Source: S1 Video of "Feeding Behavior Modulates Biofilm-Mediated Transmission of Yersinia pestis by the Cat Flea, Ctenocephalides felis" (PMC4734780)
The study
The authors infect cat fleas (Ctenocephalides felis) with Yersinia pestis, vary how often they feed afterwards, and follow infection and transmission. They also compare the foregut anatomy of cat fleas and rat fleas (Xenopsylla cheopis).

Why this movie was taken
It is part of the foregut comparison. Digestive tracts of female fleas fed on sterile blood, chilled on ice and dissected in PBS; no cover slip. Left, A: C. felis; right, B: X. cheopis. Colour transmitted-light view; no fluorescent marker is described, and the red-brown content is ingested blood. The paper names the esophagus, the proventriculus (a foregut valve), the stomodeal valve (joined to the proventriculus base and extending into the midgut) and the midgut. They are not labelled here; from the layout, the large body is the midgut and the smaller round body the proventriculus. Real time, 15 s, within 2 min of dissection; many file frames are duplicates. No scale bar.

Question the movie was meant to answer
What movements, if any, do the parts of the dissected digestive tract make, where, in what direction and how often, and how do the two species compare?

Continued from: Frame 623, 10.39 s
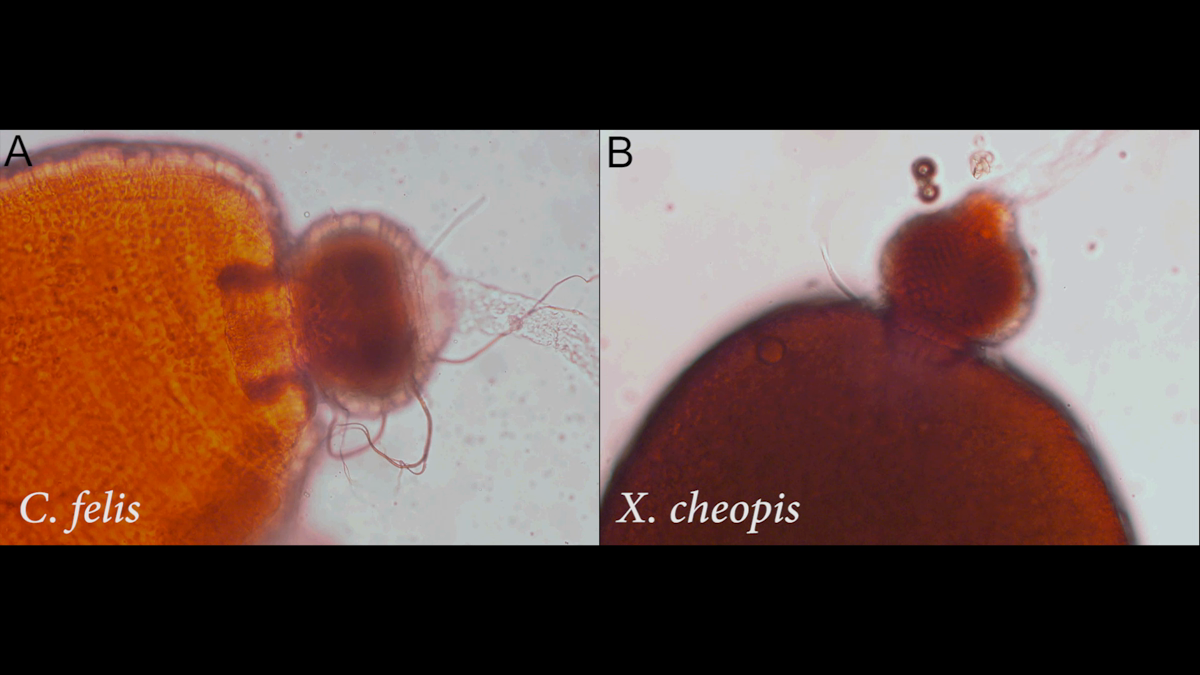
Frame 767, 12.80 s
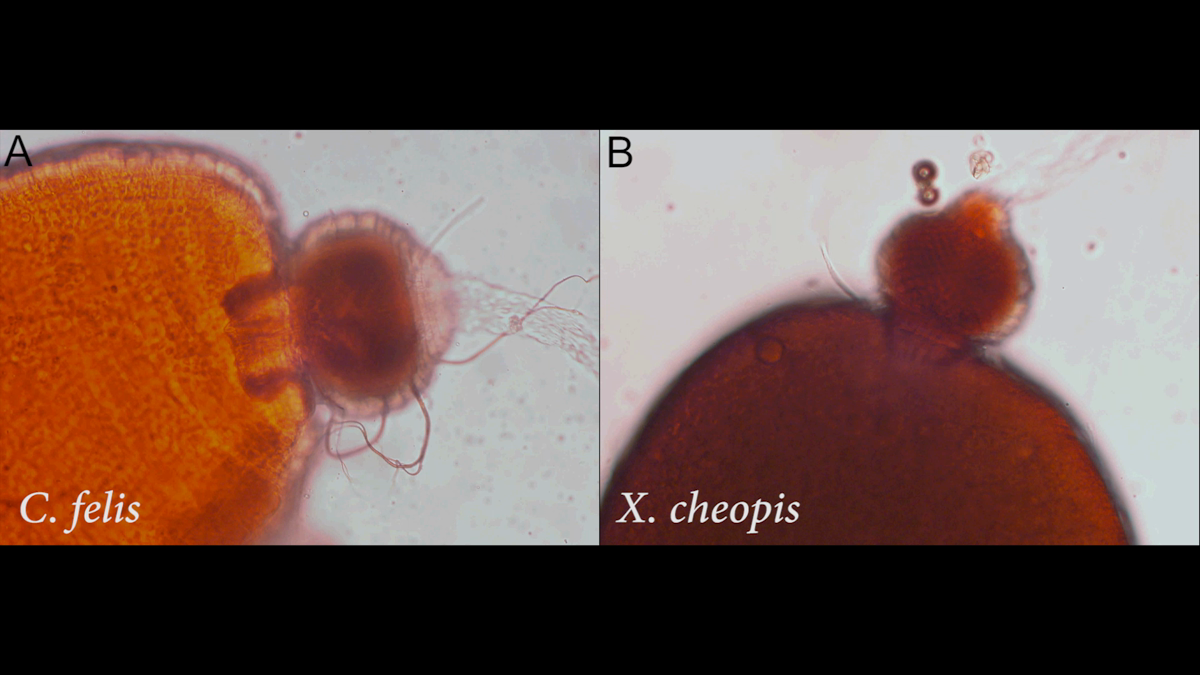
Both foreguts are still beating and still hold their blood, so nearly 13 s of contraction has not visibly drained either chamber into its midgut or esophagus. Sustained churning of a retained meal remains the best reading.

*C. felis* passes through one beat in about 0.5 s, close to its earlier rate and as strongly as before. Its flattened chamber rounds out, stays round for another 0.15 to 0.2 s, then flattens as the upper stomodeal valve wall thickens and tilts inward. Here the two start almost together, but the valve wall reaches full tilt, near 12.8 s, before the chamber is flattest, so the valve's lead is short and shows mainly in its earlier peak.

*X. cheopis* rests for at least 0.2 s with its probable spine rows visible, then tightens within about 0.05 to 0.1 s and takes roughly 0.15 s to round out again, still alternating stronger and weaker squeezes. Its bulge toward the esophagus persists at rest and stands out more during the squeeze, so it is a resting feature that contraction accentuates. The probable valve walls at its base tilt and return together with the chamber, with no clear lead, so active closing and passive tugging both remain possible. Neither midgut contracts strongly, although the *C. felis* shoulder still dips with the valve.

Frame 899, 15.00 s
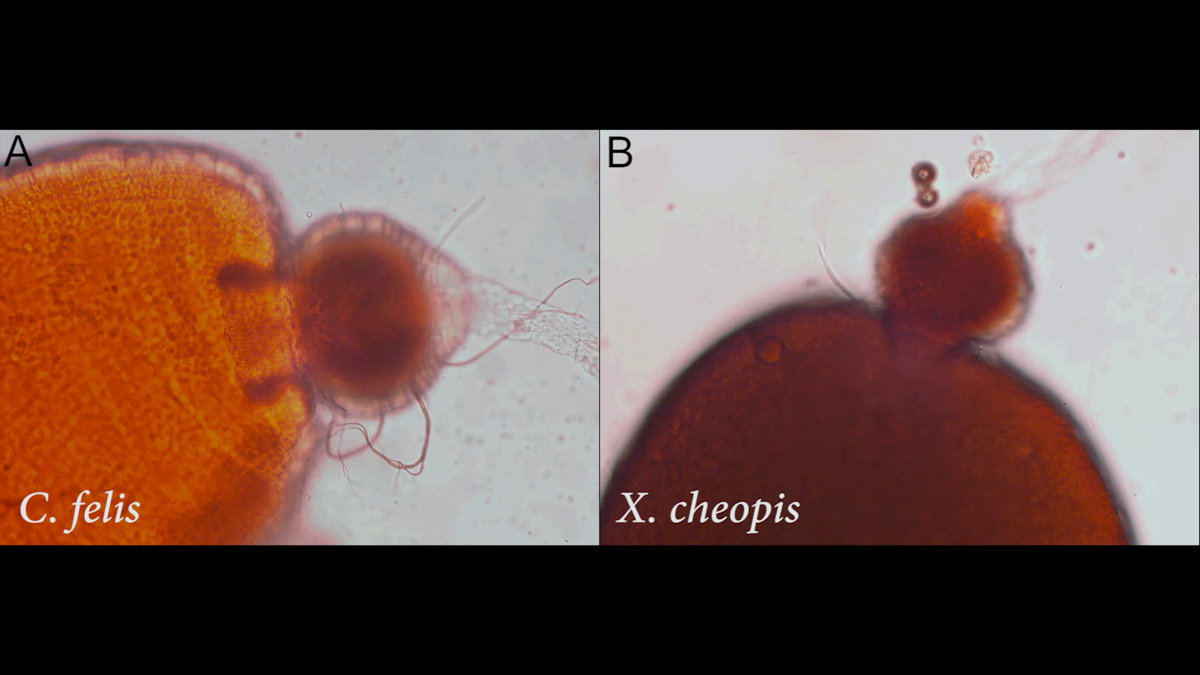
Both proventriculi are still churning retained blood at the end of the movie, after 15 s with no visible emptying or decline. In *C. felis*, the stomodeal valve wall tilts inward just ahead of the full flattening of the esophageal face. The valve wall straightens again about 0.1 s later, while the chamber stays flattened until about 14.9 s and then rounds up. The valve therefore recovers on its own schedule, which supports separate muscle control and argues against simple tugging by the chamber.

*X. cheopis* rests with its probable spine rows clear, squeezes within about 0.05 to 0.1 s, and rounds out over roughly 0.15 s. The streaks at its base blur in this squeeze along with everything around them, so their fading says nothing about the valve.

Overall, *C. felis* beat 31 times and *X. cheopis* 35 times, about 2.05 and 2.3 beats per second, which is why their phases drifted. The *C. felis* valve swings and recovers ahead of its chamber, whereas the probable *X. cheopis* valve walls move in step with theirs. The *X. cheopis* midgut showed only small tugs with the beat, while the *C. felis* shoulder contracted strongly once, early on, and otherwise dipped with the valve. One gut per species cannot establish a species difference.

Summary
The proventriculus is a muscular, spine-lined valve that, from other work, churns blood and helps prevent backflow [PMC5794196]. Both isolated proventriculi beat for the full 15 s, so their rhythm does not need the rest of the flea. In *C. felis*, the esophageal face pulls toward the midgut about every 0.49 s (31 beats), turning the round chamber (0.00 s) into a flattened one (0.33 s, 10.39 s) before it rounds up. The stomodeal valve wall swings inward with every beat, peaks about 0.1 s before the chamber is shortest, and is straight again while the chamber is still short. In *X. cheopis*, the whole chamber tightens within about 0.05 to 0.1 s and rounds out more slowly, probably by elastic recoil, about every 0.43 s (35 beats), with strong and weak squeezes alternating. The front *C. felis* midgut wall also contracted strongly at about 2.0 to 3.0 s. Both chambers still look full at 15.00 s, so the muscle is probably churning retained blood rather than emptying it.

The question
The movie answers this largely. Both proventriculi beat regularly, at about 2.05 per second in *C. felis* and 2.3 in *X. cheopis*. The companion movie of a live *X. cheopis* shows about 2.7 per second, so the isolated rate is of the same order. *C. felis* shortens by about 13% along the gut axis with almost no change in width, whereas *X. cheopis* narrows by about 10% as its esophageal end also draws in. The *C. felis* valve walls approach each other, mostly by movement of one wall, and slightly lead the chamber. Two dark bars under the *X. cheopis* base, probably its valve walls, tilt in step with each squeeze without a clear lead. The *C. felis* midgut shoulder dips with each valve swing and contracted once on its own; a slight later dip farther back suggests, but does not show, a travelling wave. The *X. cheopis* midgut is only tugged. Blood area falls by about 11% and 16% per beat and recovers, so a small to-and-fro transfer is possible. Net flow and valve opening cannot be judged through dense blood, and one gut per species cannot establish a difference.

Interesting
1. *X. cheopis* beats alternate between strong and weak without exception: one flank moves about twice as far on every second beat, and whole-chamber area alternates too, though less strictly. Muscle or its pacemaker may not recover fully between beats, or different muscle bands may take turns. Confidence is high that alternation is real in this gut, because *C. felis*, filmed similarly, does not alternate; it is low for the cause. High-speed imaging of muscle calcium in several guts, with the beat slowed by cooling, would separate these.

2. In *C. felis*, the valve wall peaks and straightens ahead of the chamber. Separately timed muscle could narrow the midgut side as churning starts. Confidence is fairly high for separate timing, low for sealing, since the chamber stays squeezed after the gap reopens. Calcium imaging of each muscle, with fluorescent beads in the blood meal, could test order and leakage.

3. The two guts keep slightly different steady rates, so their phases drift and realign about every 4 s, suggesting a local pacemaker in each. I am fairly sure the rhythm is local, but not whether muscle or attached neurons generate it; in locusts, isolated foregut ganglia can produce rhythmic output [PMC3429060]. Blocking neural activity with tetrodotoxin, or removing any attached ganglion, while recording beats would separate these sources.

